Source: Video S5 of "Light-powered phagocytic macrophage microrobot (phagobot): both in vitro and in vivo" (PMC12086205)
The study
The authors apply a tightly focused near-infrared laser (1064 nm) to single macrophages, in culture and in living zebrafish larvae, and test how the light affects the cells' state, movement and phagocytosis. They call a macrophage treated this way a "phagobot".

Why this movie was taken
It belongs to the in vivo part. The larva is 6 days post-fertilization, from the Mpeg1:GFP line (GFP in macrophages), anaesthetised with MS-222 and immobilised on agarose. The laser is aimed at the periphery of a macrophage in the intestine, then moved along a path chosen by the operator. The frames are a single greyscale brightfield view through a 60× water-immersion objective; no GFP signal is shown in the first and last frames. The authors tell intestinal wall, mucus and lumen apart roughly by brightfield contrast; text at the top of the frames names mucus and lumen, with an arrow. Scale bar 5 µm. No clock is printed in the frames seen; the frame interval, playback speed and the laser power for this movie are not stated.

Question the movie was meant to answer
How does a macrophage in the gut of a living larva behave, in shape and position, when a focused laser beam is applied to it and moved?

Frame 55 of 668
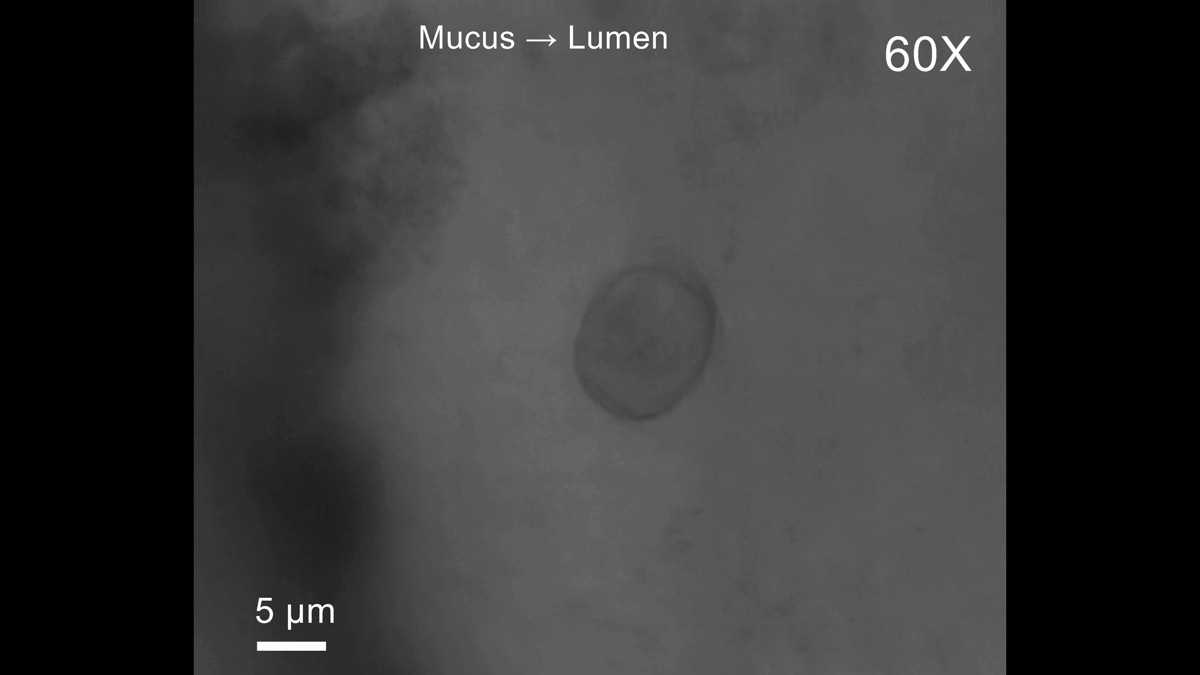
The system is a single macrophage inside the gut of a living zebrafish larva, where an epithelial wall is coated by mucus and encloses a fluid-filled lumen. Gut macrophages normally reside mostly beneath the epithelium, engulfing microbes and debris. In other settings, macrophages crawl by pushing actin-driven protrusions forward, gripping their surroundings and contracting the rear with myosin. Mucus is a viscous gel, while the lumen gives a cell little to grip, so each compartment should resist or support movement differently.

The experiment asks whether a focused near-infrared beam at the cell's edge can make it change shape and follow. The beam could pull the cell optically: in zebrafish embryos, tweezers moved a macrophage free in a vessel but not tissue-resident ones (PMC4802177). Or local heating or signalling could recruit the cell's own actin, and in the authors' culture movies illuminated macrophages push out protrusions at the lit side. Dragging and crawling must be told apart. Speed helps only if time is known; the 60X mark is probably the playback speed, which would make each frame about 2 s at ordinary video rates.

At present the macrophage is rounded, about 10 by 11 µm, with a smooth margin and no visible pseudopods or polarity, which suggests a quiescent or weakly attached cell. It lies clear of the dense, granular material nearby, probably wall or mucus. Its identity rests on the authors' targeting, because brightfield shows no GFP, and one frame cannot show whether the laser is already acting.

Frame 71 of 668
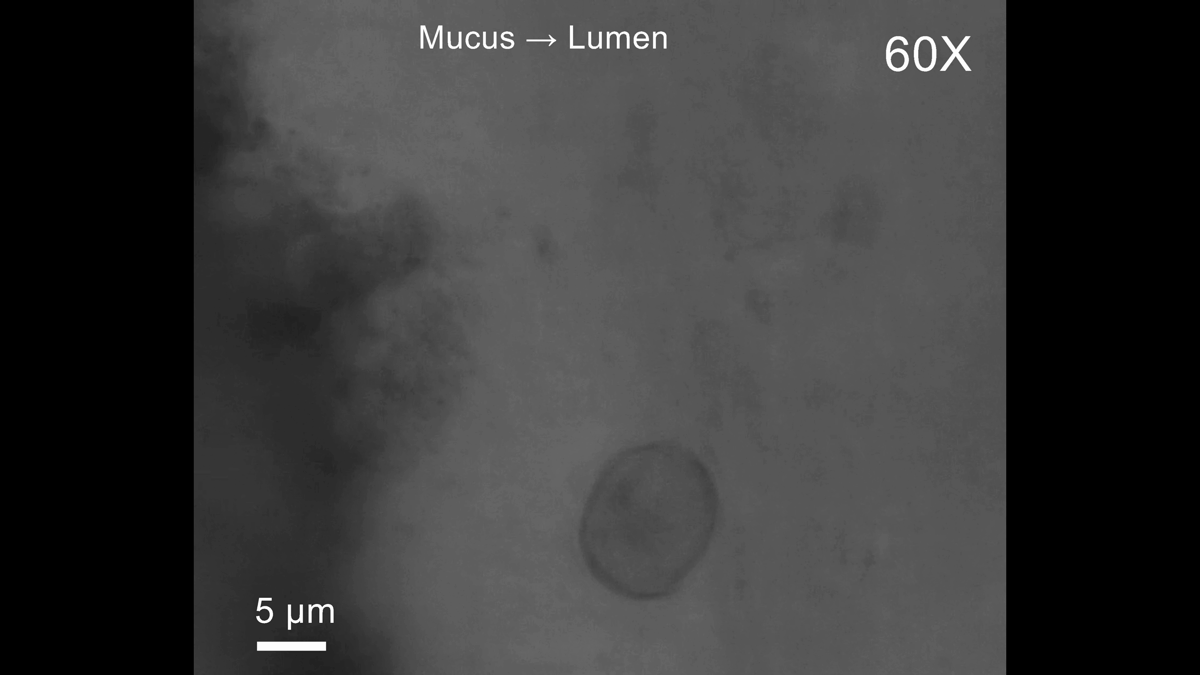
The macrophage has not detectably moved through the gut: it and its surroundings shift together. After the cell holds still, the cell and the dense granular material beside it are both displaced by about 13 µm in the same direction, and their separation stays the same to within about a micron. The change is a join between two stretches of recording rather than a motion: for a moment the cell appears twice, once near each position. How much time passed across the join is unknown, so no speed can be read from it.

The field was probably reframed by the operator between the two stretches. A gut contraction or twitch is possible, since MS-222 does not necessarily silence intestinal muscle, but the dense material shifts as a block, without the squeezing expected of peristalsis.

The macrophage keeps its size, rounded outline and smooth margin on both sides of the join, with no protrusion or trailing tail. So nothing here shows a response to the laser, either passive or active, and whether the beam is on remains unknown.

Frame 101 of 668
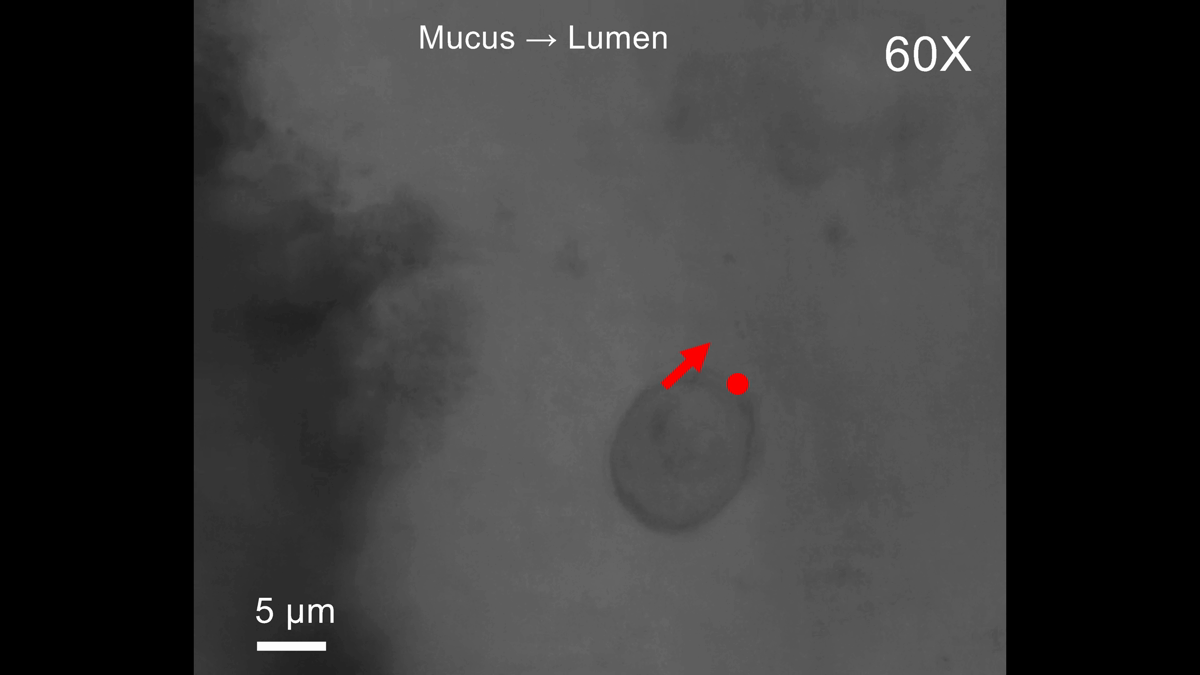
The macrophage now moves relative to the gut, travelling about 5 µm in the direction of the annotated arrow, while the dense material beside it stays in place. Unlike the earlier jump, this is real displacement. About half of it comes in a short burst soon after the start, and the rest is slower. If 60X is the playback speed, the whole trip takes about a minute. That is faster than the 2.1 to 2.4 µm/min average of macrophages on the larval zebrafish heart (PMC7604347), but not so fast that it rules out a motile cell.

The dot, presumably the laser position, is drawn only at the start, just inside the leading margin, and again at the end, at or just ahead of that margin. The cell therefore goes where the dot goes, but the movie does not show the beam and cell moving together in between.

No pseudopod or tapered rear is visible. The outline stays near 10 by 11 µm, and a dark internal body keeps its place, so the cell neither crawls recognisably nor rolls. A gentle pull on a weakly attached cell would look like this. However, a small particle ahead moves the same way, by about 7 µm, while others barely move, so local fluid or mucus flow may contribute.

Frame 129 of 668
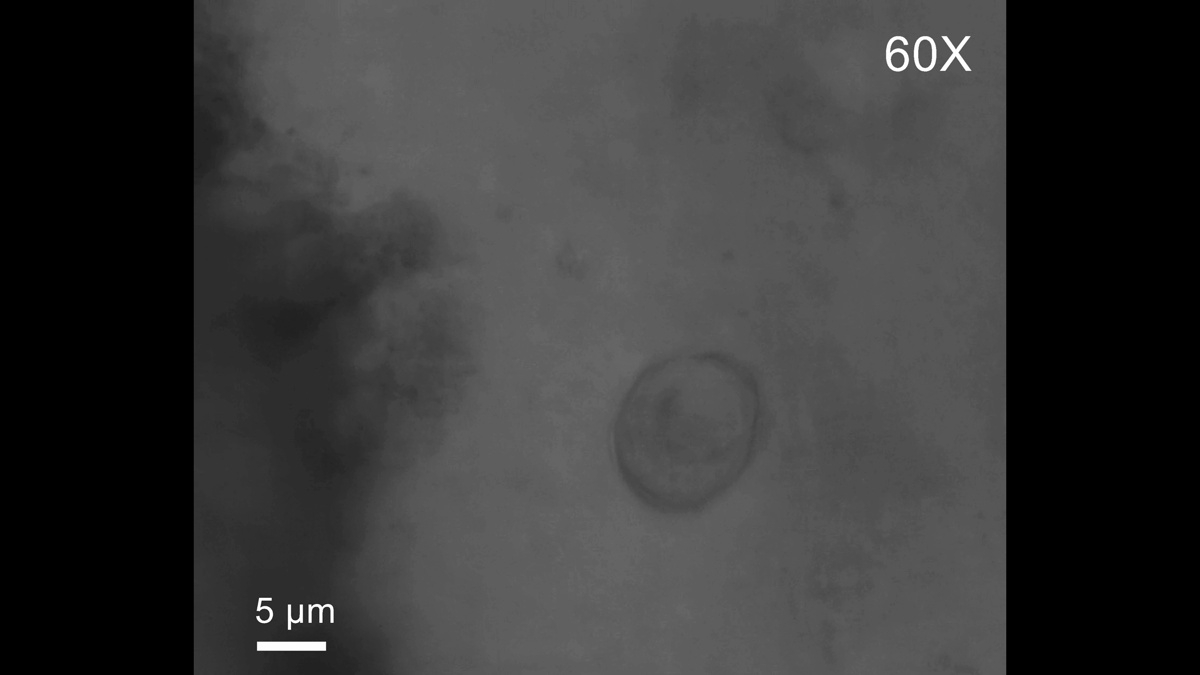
The macrophage is slowing near the end of its trip toward the lumen and still moves as a rounded body without visible protrusions. It shifts a further 1.6 µm or so relative to the dense wall material, mostly in the first half of the interval. The laser marker soon disappears, so the beam's role cannot be read directly.

A particle ahead of the cell travels about 2.4 µm in a similar direction and also slows, while nearer particles stay put, perhaps in another plane. This strengthens the case for some local flow. Yet midway the cell alone sidesteps by about 1 µm toward the wall, then largely recovers. That suggests a force on the cell itself, possibly a shifting or released trap, recoil of elastic mucus or the cell's own contractility.

The cell keeps its 10 by 11 µm outline, without a pseudopod or tail. Sharper internal detail probably reflects focus, so no active shape response is established.

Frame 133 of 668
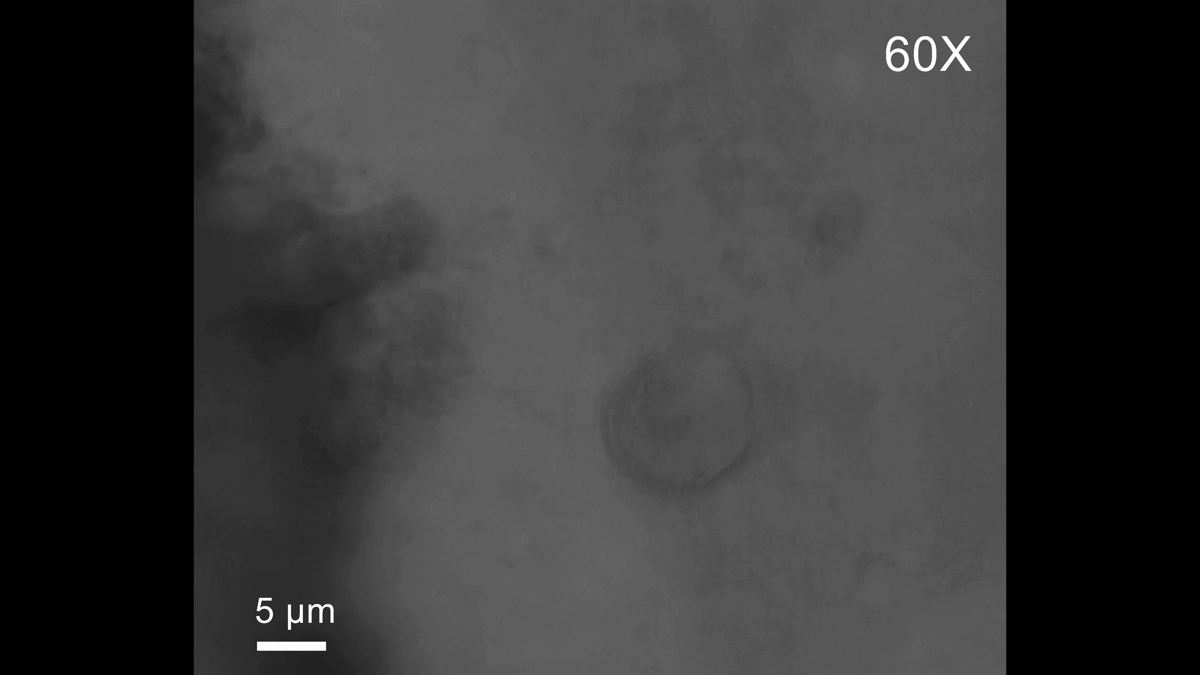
The macrophage shows no clear response of its own here; the plane being viewed through the gut contents seems to have changed. Its margin fades and partly doubles while blurred bodies appear in the mucus or fluid ahead of it and the wall texture softens. A change across the whole field points to refocusing, or to the tissue moving in depth, rather than membrane ruffling or damage to the cell.

The cell also ends about 1.4 µm back, slightly closer to the dense wall material, which holds its place. Nearly all of this comes in the second half, together with the focus change. A small particle between the cell and the wall shifts about 2 µm roughly the same way, so a shared shift of the luminal contents, or an apparent offset from refocusing, is likelier than crawling.

The macrophage remains rounded at about 11 µm, without a pseudopod or tail. With no laser marker visible, release from the trap remains only a guess.

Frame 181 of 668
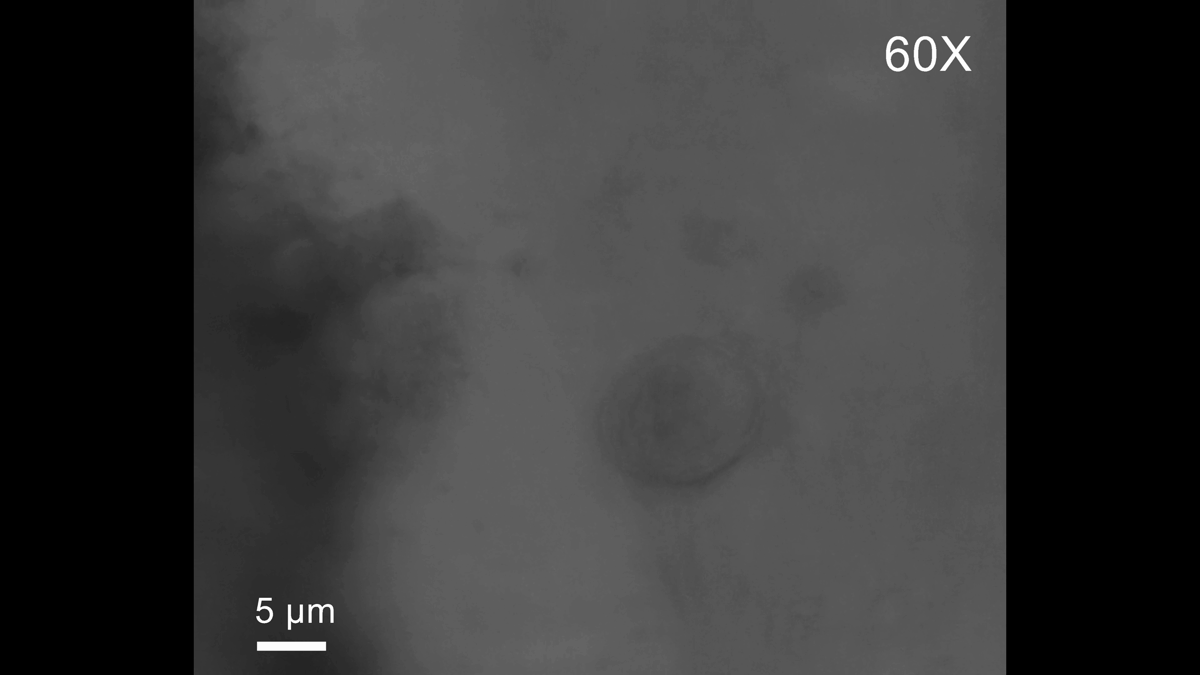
The macrophage now stays almost in place while nearby gut contents drift past or toward it, so simple carriage by local flow explains its behaviour less well here. It ends within about 0.5 µm of where it began relative to the steady wall, whereas a particle ahead of it comes back about 5 µm, unevenly. Another clump moves up to the cell's margin by mid-interval. The macrophage may be held by mucus, weak adhesion or an unmarked trap, or the particles may lie in a faster-moving layer at another depth.

Around the clump's arrival, the cell's margin on that side becomes slightly angular, then rounds again. This could be a small deformation, but the focus is also changing, and no phagocytic cup or engulfment is visible. A faint strand behind the cell, clearest mid-interval, is probably mucus; its attachment is unproven, so it cannot be called a trailing tail. Active crawling remains unsupported.

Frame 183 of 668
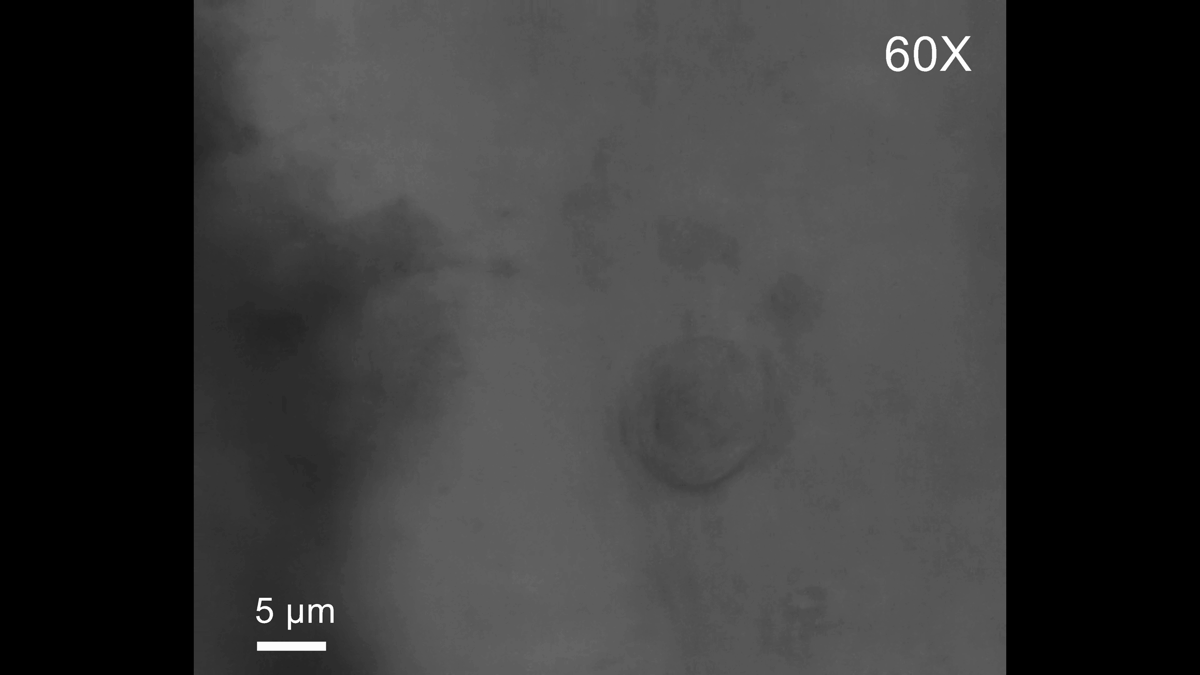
The macrophage and the loose gut contents end up displaced in opposite directions, so a single uniform flow cannot have carried both. The cell lies about 1 µm farther from the steady wall material, while clumps ahead of it lie about 1.5 to 2 µm nearer the wall. A separate force on the cell is plausible: a trap, its own motility, elastic mucus, or fluid moving differently at the cell's depth, as gut contents can when they recirculate.

The change appears over only two frames, but particles, mucus strand and focus all change at the same moment. Missing recording time is therefore likely, and the abruptness cannot be used to choose between pulling and crawling. The refocus alone could also offset objects at different depths in opposite directions.

The nearest clump closes on the cell by about 2 µm through this relative motion, without contact or a phagocytic cup. The macrophage goes from slightly oblong to nearly round, about 11 µm across, which fits relaxation of a mild deformation but could equally be a new optical section. A faint speck at its margin is too indistinct to call a pseudopod.

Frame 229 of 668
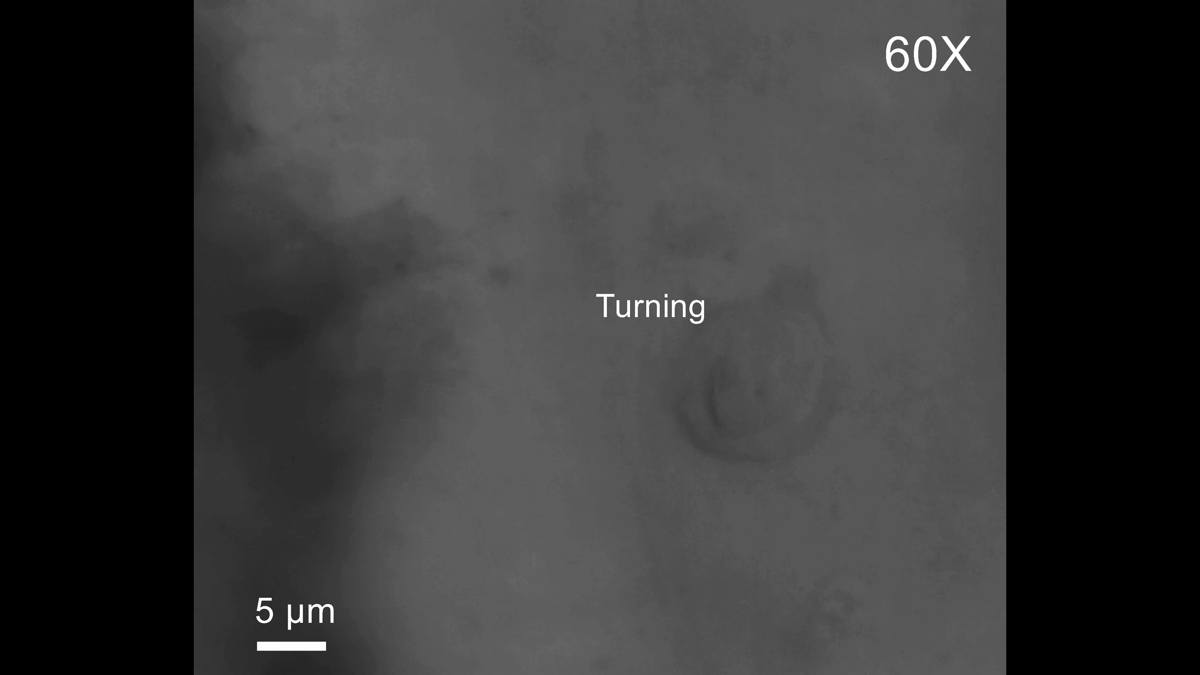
The macrophage travels another 5 µm or so away from the wall as a rounded body, with no pseudopod leading it. Renewed pulling along an operator-chosen path fits the shape best, but the pace does not exclude active movement: if 60X is the playback speed, this leg takes about a minute and a half. The cell moves about 2 µm early on, nearly straight away from the wall, then creeps steadily and veers toward the neighbouring clumps. The "Turning" label probably names this bend: the internal dark fold stays on the wall-facing side, so the cell is changing course rather than visibly rotating.

The nearest clump holds almost still until the cell's margin reaches or overlaps it, then shifts just over 1 µm ahead of the cell. Pushing is plausible, but another clump drifts similarly, and a particle behind the cell moves 2 to 2.5 µm away from the wall, so mucus or fluid may be dragged along or flowing too.

The faint speck barely moves as the cell slides past, so it is more likely mucus than a pseudopod. Without a laser marker, optical pulling remains inferred, and no engulfment is visible.

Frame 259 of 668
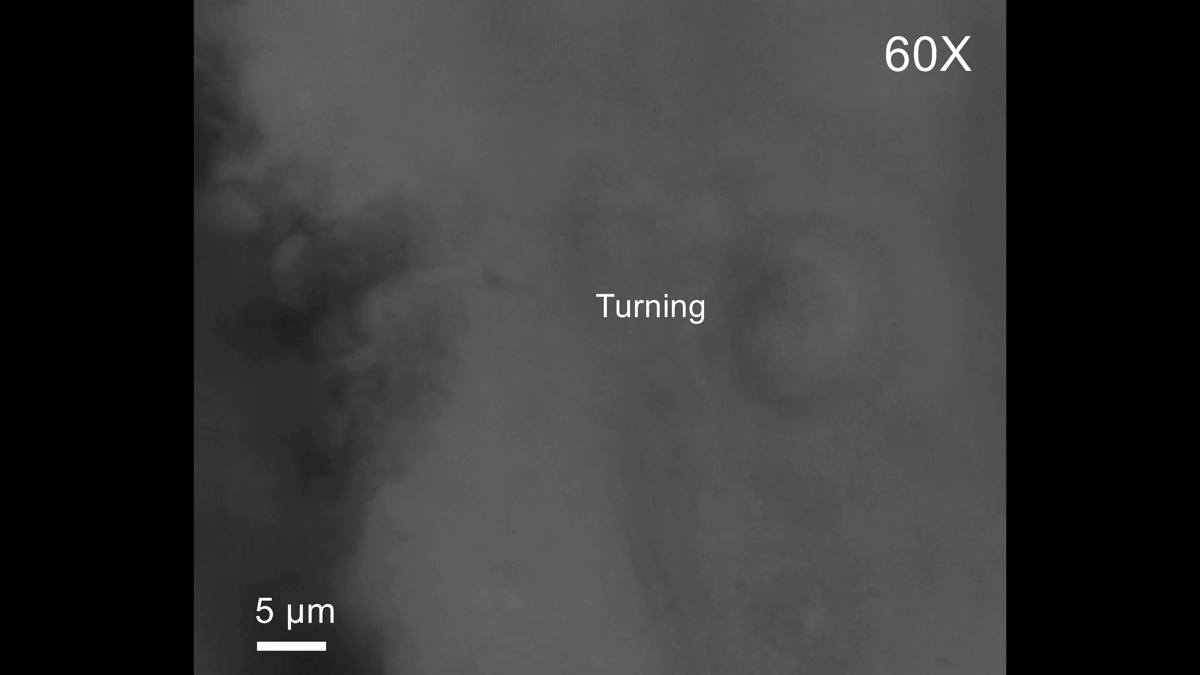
The macrophage goes round the bend and ends where the laser mark is placed. It moves about 5.5 µm relative to the nearly steady wall, away from it and along the arrow. The motion is uneven: slow creep, an abrupt step of about 3 µm, a near pause, then slower travel. The mark is drawn only at the start of the turn, just inside the leading margin, and again at its end, about 5.5 µm farther on and near that margin. This agrees with a beam leading the cell, but the beam's progress between the two marks is not shown. Nearby debris hardly moves at the abrupt step, so the step belongs to the cell: mucus may have yielded, or the trap may have moved quickly.

The nearest clump stays put while the cell's outline slides over it, which weakens the case for pushing and argues against flow carrying both. They probably lie at different depths; no phagocytic cup is visible, so overlap is not evidence of uptake.

The macrophage stays broadly rounded, without a clear pseudopod or tail. Its margin blurs as the wall's rounded texture sharpens, so a focal change, not lysis or spreading, best explains its late appearance.

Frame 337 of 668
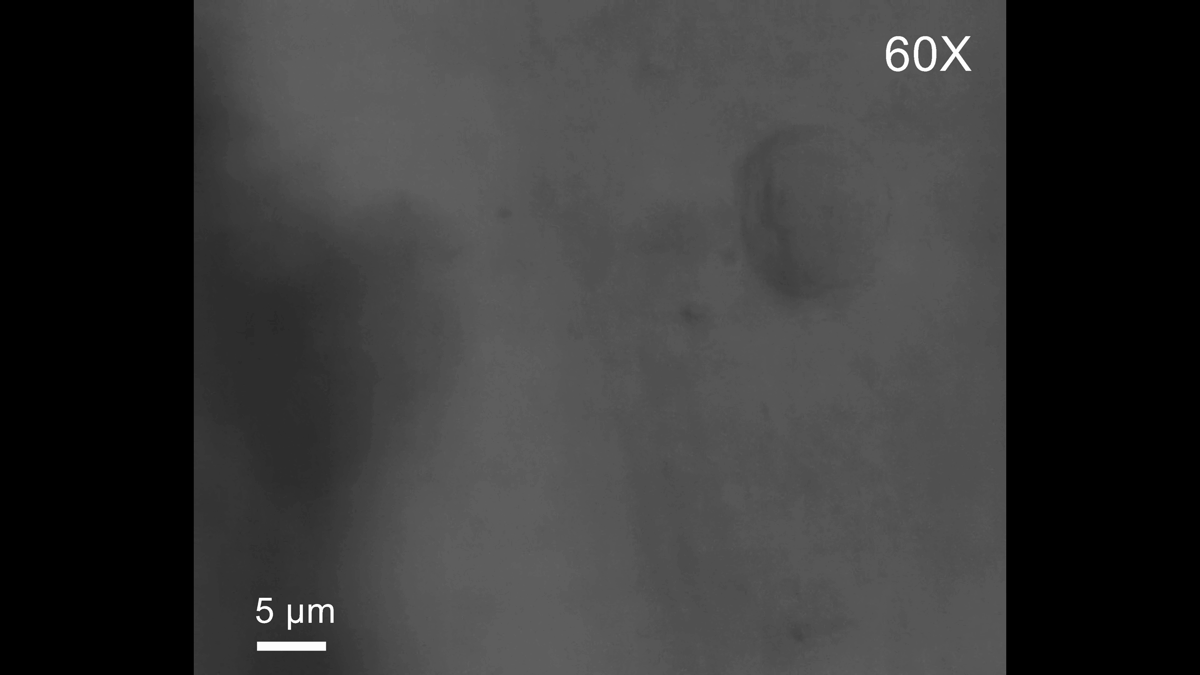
The macrophage has completed its turn and now travels roughly parallel to the wall, covering about 8 µm before slowing. The progress is uneven, with quicker shifts early on that coincide with changes of focus. The cell first edges outward by about 2 µm, then comes back toward the wall. A debris particle near the wall stays almost in place from the early part of this run, and one just behind the cell shifts only about 1 µm, toward the wall. Bulk flow is therefore a poor explanation, and a force on or from the cell fits better. No laser marker is visible, so optical pulling along the operator's path remains an inference.

The darkest patch within the outline passes from the leading, wall-facing side toward the rear, which could suggest rolling or organelles shifting. But the patch stays within about 2 µm of one place in the gut, where the nearest clump lay before the cell slid over it. It is therefore at least partly that clump, seen through or beside the cell at another depth, and it gives no evidence that the cell rolls. A fold along the wall-facing margin does travel with the cell.

The outline becomes slightly oblong, but there is no clear pseudopod or trailing tail, so active crawling is not visible.

